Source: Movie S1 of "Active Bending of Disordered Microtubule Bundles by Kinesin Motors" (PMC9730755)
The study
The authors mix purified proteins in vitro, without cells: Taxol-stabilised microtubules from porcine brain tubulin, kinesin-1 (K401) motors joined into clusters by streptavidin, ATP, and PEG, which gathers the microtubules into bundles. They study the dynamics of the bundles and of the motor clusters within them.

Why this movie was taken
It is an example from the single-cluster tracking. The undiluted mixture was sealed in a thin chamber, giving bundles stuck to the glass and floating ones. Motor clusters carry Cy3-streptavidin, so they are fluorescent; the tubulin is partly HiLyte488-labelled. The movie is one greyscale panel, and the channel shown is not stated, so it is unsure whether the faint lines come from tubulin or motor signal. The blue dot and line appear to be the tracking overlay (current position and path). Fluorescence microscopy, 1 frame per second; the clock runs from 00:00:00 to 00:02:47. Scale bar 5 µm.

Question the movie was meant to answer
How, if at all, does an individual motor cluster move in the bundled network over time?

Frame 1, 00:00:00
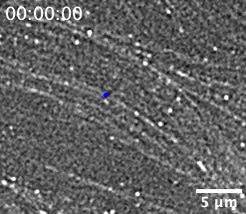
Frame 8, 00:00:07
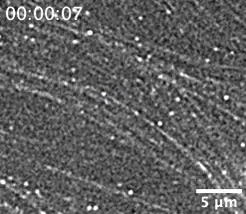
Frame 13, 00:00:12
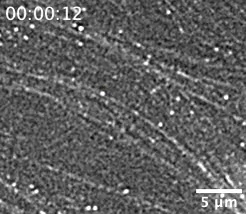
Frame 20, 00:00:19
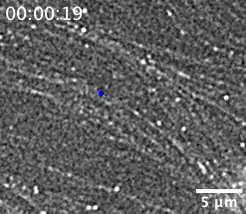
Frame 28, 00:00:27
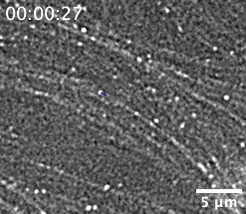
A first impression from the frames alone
A cluster immobile for about 124 s suddenly runs 2.7 µm and locks again. This spot keeps its place for the first two minutes, apart from a shift of about 0.2 µm after 52 s, while the nearby large cluster does not shift. Between about 124 and 138 s it travels about 2.7 µm away from the scale-bar side (mean about 0.2 µm/s), leaves its old site empty, and then stays fixed to the end. A cluster that looked glass-stuck or dead was therefore mobile in principle. Stationary and moving clusters may be one population with very long dwell times, which affects how immobile fractions and diffusion exponents from short tracks are read. The notes do not identify this release.

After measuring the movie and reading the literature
Parked kinesin cluster restarts after two minutes
A cluster of kinesin motors that sat still for about two minutes suddenly moved 2.7 µm in a straight line parallel to the microtubules, backtracking once, and parked again; only 6 of 67 similarly long rests in three movies ended in such a run.

What is untested comes first: nothing here shows what held this cluster or what freed it. There is no ATP-free control, no separate tubulin channel and no polarity marker.

The event itself is real. Kinesin-1 clusters in these bundles walk, stop, reverse and detach. This one stayed within about 0.02 µm of fixed positions from frame 1 to 126, with one 0.12 µm shift near frame 55. At frame 127 it left. It covered 1 µm in two seconds, stepped back 0.52 µm, then advanced to 2.7 µm by frame 139 and stayed for the remaining 30 s. The backstep is new to the description. The old site emptied as the spot left, no other spot entered, and width and brightness matched before and after. A bright neighbour stayed fixed, so this is not drift.

The path is straight to 0.07 µm and parallel to neighbouring fibres, with steps at ordinary kinesin speed. I read it as a reversible stall followed by walking, at about 65%. Two measurements go against this. No fibre is visible under the path, although one is detected 0.5 µm to the side. Also, out-of-focus haze about 2 µm away rose in the 20 s before release. In Movie S2 a cluster parked for 200 s left just after a moving bundle arrived. A passing or sliding microtubule is therefore a serious rival.

Restarts are uncommon. Of 67 rests lasting at least 60 s in three movies, 42 were still parked when tracking ended, 19 ended in shifts under 1 µm, and 6 in runs of 1 µm or more. Outside this movie, three restarts after 48 to 200 s are clean by kymograph. Of 112 tracked clusters, 31 never moved.

The one-population idea is permitted only. A heavy-tailed dwell fits as well as a mixture with 11% immobile clusters, and its advantage over one exponential shrinks when real runs are required. Mixed cluster sizes would look the same.

The paper reports stalling, reversal and brief pauses, and ends runs at final stalling or detachment. Its text, SI and Figures 1-4 give no pause durations, no restart after minutes and no paused state. Long pauses between runs are known for dynein in antiparallel overlaps and pauses for reconstituted vesicles. What is left as new is the duration, in kinesin-1 clusters. The practical lesson is modest: a stall in a three-minute movie need not be final.

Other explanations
1) Carried by, or knocked loose by, a sliding or newly arriving microtubule (about 28%, raised). For: no fibre is visible under the path in any epoch, and haze at (234-246,158-176) rises from 125 at frame 105 to 162 at frame 118 and is 132-147 in frames 123-129, against a movie SD of 14. In S2 the 200-s cluster leaves just after a moving bright bundle comes to within about 1 µm, and then travels beside it. Against: no new fibre appears on the path during or after the run, the neighbour spot 1.7 µm away does not move, and the haze also fluctuates without a release. Haze and release coincide in one event, so cause is untested.
2) Two clusters exchanging, or bleaching (about 2%). Against: continuous one-spot track, site emptied at the same time, matched width and intensity.
3) Detachment and diffusion then rebinding, or one-dimensional diffusion along a filament (about 5%). Against: at most 0.07 µm sideways over 2.7 µm and forward at every step from frame 131 to 139; for: one 0.52 µm backstep. Not formally excluded with 13 steps.
4) Drift or splice (below 1%). Against: fixed neighbours and uniform frame differences.
5) Rest 1 being on glass and not on a filament: not excluded; the axial micro-shifts make it less likely.

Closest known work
Nearest, PMC3762337 (opened, passages): single dynein dimers in antiparallel microtubule overlaps look immobile but move bidirectionally 'with long pauses between each run'. Same behaviour; differs in motor (dynein) and bundler (Ase1).
PMC9730755 (source, opened): same system; stalls, reversals and brief pauses; no restart after minutes and no dwell statistics.
PMC10662051 (opened, passages): reconstituted vesicles with dynein and/or kinesin-3 run, pause and reverse; single-species vesicles also pause, attributed partly to inactive bound motors.
PMC6139881 (opened, passages): kinesin-1 pauses and traffic jams, spontaneous pause about 0.12 s.
PMC5347089 (opened, passages): 7 of 61 motile single kinesin-1 paused for 3 s or more; cites that cargoes with more kinesins tend to pause at defects.
PMC12937800 (opened, passages): in cells, single kinesin-1 does not pause but multi-motor vesicles do.
PMC7873188 and PMC11268426, opened, passages: vesicle pauses at microtubule ends in worm neurons; kinesin-14 bundle sliding. Neither covers this.
The source's ref 37 (kinesin-1 reversals in PEG bundles) was not opened; it is known only from the source's description.
Left as new: the minutes-long duration, for kinesin-1 clusters in PEG bundles, followed by a micrometre-scale run.

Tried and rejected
Identity swap, drift, splice and bleaching: tested and rejected. Fibre under the path: searched and not found, although the same profile detects the parallel fibre 0.5 µm away; this counts against a visible bundle as the track. In my first report I said the haze was low at release; that came from a wider box. The box centred on the haze stays raised, so that argument is withdrawn. My first exponential-plus-immobile fit did not converge and was replaced by a check. Weibull was worse than Lomax. The thirty-fold fall in exit rate counts any exit beyond 0.25 µm. For exits that reach 1 µm the fall is also about thirty-fold (0.023 to 0.0007/s) but rests on 1 event in the last bin; with a 1 µm radius it is only three- to five-fold. Caveats: tracks under 60 frames excluded, rests pooled although not independent, three short movies, automatic links in crowded areas may swap identity. Not possible here: ATP-free control, tubulin channel, polarity.

